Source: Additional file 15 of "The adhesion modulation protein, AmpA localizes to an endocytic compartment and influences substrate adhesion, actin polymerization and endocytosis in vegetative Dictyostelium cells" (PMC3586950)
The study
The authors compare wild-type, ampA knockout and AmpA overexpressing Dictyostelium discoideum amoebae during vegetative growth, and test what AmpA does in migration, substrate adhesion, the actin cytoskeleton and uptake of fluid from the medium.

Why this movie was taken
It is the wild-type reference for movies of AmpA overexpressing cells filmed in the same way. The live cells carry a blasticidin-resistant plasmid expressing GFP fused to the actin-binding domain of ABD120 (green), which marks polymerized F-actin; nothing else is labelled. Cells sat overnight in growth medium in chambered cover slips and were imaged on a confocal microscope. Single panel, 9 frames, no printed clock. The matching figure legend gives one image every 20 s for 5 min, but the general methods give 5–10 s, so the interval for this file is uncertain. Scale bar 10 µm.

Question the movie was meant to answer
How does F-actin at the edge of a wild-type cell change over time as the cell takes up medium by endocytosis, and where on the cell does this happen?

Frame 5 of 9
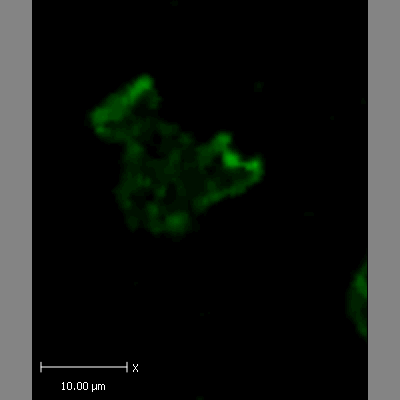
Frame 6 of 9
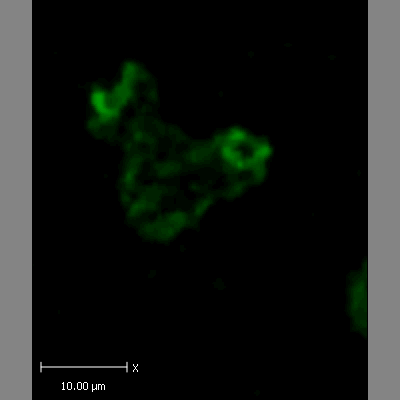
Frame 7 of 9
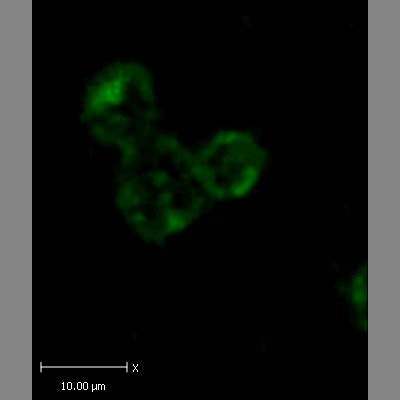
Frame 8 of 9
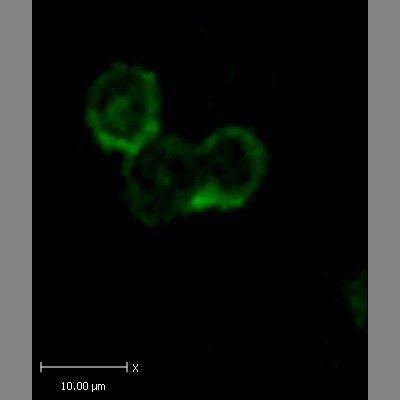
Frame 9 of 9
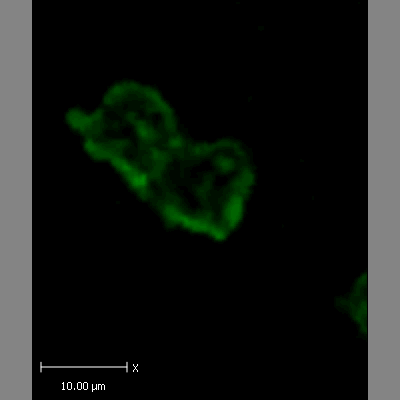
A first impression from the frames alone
Hollow fronts turn into round lobes with little outward advance. Between frames 6 and 8 the outermost reach of each front hardly changes. The concavity fills in and the outline rounds within roughly the span already set by its lips. This argues against either lobe being mainly a pseudopod pushed outward. It would fit a roof closing over a cup, or a bleb that detaches membrane from the hollow's cortex and swells only as far as membrane stretched between the lips allows. Blebbing from concave edges is known in Dictyostelium, but which process acts here is not resolved. The implied possibility is that one hollow can either trap medium or fill with cytoplasm.

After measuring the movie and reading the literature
A hollow cell front rounds without advancing further
In one wild-type amoeba, two actin-rich fronts are pushed out 2–3 µm and then stop, and one of the two visibly fills its hollow and rounds without advancing further; this fits a feeding cup closing or withdrawing, but neither uptake of fluid nor the cause of the rounding was tested.

What could not be tested comes first. The movie has one F-actin label, one optical section and 20 s steps. It cannot show whether medium was trapped, whether membrane left its cortex, or what made the lobes round. A search for a captured vesicle gave nothing specific.

A growing wild-type amoeba makes two actin-rich fronts. The first reader said that over frames 6–8 both stop advancing while their hollows fill. The stop is real at both: the upper-left front changes by at most 0.5 µm from frame 6 to 8, and the right front dips by up to 0.9 µm and ends 0.4–0.7 µm down. Just before, both had advanced 1.7–3.5 µm with bright F-actin in the new area. So they were pushed out, and pushing then ended; a flat reach afterwards is no argument against it.

Filling without advance holds for one front of two. At the upper left the mouth centre moves out 2.2 µm while the lip ends move about 0.5 µm. The right hollow is open in frame 5 and already an enclosed ring in frame 6, closing while the front moved forward 1–2 µm.

The most likely reading is a macropinocytic cup closing or withdrawing, as the authors read the same frames in Figure 9C. Light-sheet work on this species found that in lip closure depth rises only slightly while the perimeter shrinks fast in the last 20 s. The overexpresser movies support this only in part: most measured hollows fill, but just 1 of 5 fronts does so with reach as flat as here, and that case depends on threshold.

A bleb remains possible at the upper left. A dim dome lies ahead of a bright arc in frame 7, and a thin rim with an inner arc follows in frame 8, resembling the scars left by blebs at concave sites in migrating cells. Against it, the dome is brighter than cytoplasm, the arc cannot be followed as one structure, and a similar dim zone is visible in one overexpresser front.

A section effect also remains. The upper-left edge is softest in frame 7, and a neighbouring cell loses signal from frame 7 to 8. Whole-cell defocus at frame 7 is not supported: the body base and right front keep their sharpness in a test that detects added blur.

This is one cell and two fronts. The behaviour shown is ordinary for cups; the claim that one hollow can either trap medium or fill with cytoplasm is untested.

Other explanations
1. Bleb from the upper-left hollow (1 of 2 fronts), about 20%. FOR: mouth centre jumps 2.2 µm while lips hardly move; gained area is dim; an arc remains inside while a thin rim forms; matches the ABD-GFP scar, new cortex and concave-site preference in PMC5532237. AGAINST: the dome is brighter than cytoplasm and graded; no membrane marker; 20 s sampling misses bleb growth; the bright patch does not stay put between frames 6 and 8; a similar dim zone is visible in one overexpresser front. The right lobe gives little support.

2. Section effect (lobes rounding up through the plane, or a z shift), about 20%. FOR: the upper-left edge is softest in frame 7 (0.103, against 0.113–0.166 in frames 4–9); whole-cell signal rises about 20% from frame 5 to 8; the neighbouring cell's in-frame signal falls 44% from frame 7 to 8, though that cell is cut by the frame and moving. AGAINST whole-cell defocus at frame 7: edge sharpness is unchanged at the body base (0.127 to 0.131) and right front (0.123 to 0.122), and adding a 2-pixel blur lowers it detectably (0.131 to 0.109 at the base), so the test works; neighbour area and signal are steady from frame 6 to 7.

3. Continued pseudopod protrusion in frames 6–8, under 5%: reach is flat or falls.

4. Threshold or display artefact, under 5%: thresholds 8 and 14 agree in trend.

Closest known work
Nearest: PMC7614961 (passages opened), 3D light-sheet imaging of Dictyostelium cups. Same: cups extend, stall, then close at the lip with little depth change and fast perimeter loss in the last 20 s; some fail; membrane delaminates from the F-actin scaffold at closure sites. Differs: 3D, faster, PIP3 marker, closure graded directly. Left as new: nothing shown; only the untested possibility of a bleb at one front.

PMC5154761 (passages opened): cups close, often abruptly by inward collapse of the rim, or regress.

PMC5532237 (passages opened): blebs prefer concave regions and leave an ABD-GFP scar, in chemotaxing cells under agarose.

PMC7616836: abstract only.

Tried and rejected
Grey level as a test of medium against cytoplasm: rejected, because the frame 6 cup floor already reads 60–65 and body voids read near 0. Dark-void search for a vesicle: non-specific. Threshold 22: outlines fragment. Simultaneous haze as evidence for refocus: weakened, since only the upper-left edge softens in frame 7 and the right edge does not. My earlier statement that no overexpresser front shows a dim zone ahead of a bright arc: withdrawn after looking at file 17's lower front. File 16 upper front at thresholds 60 and 120: unusable, the outline runs into the region's edge. Migration movies not opened: different assay.

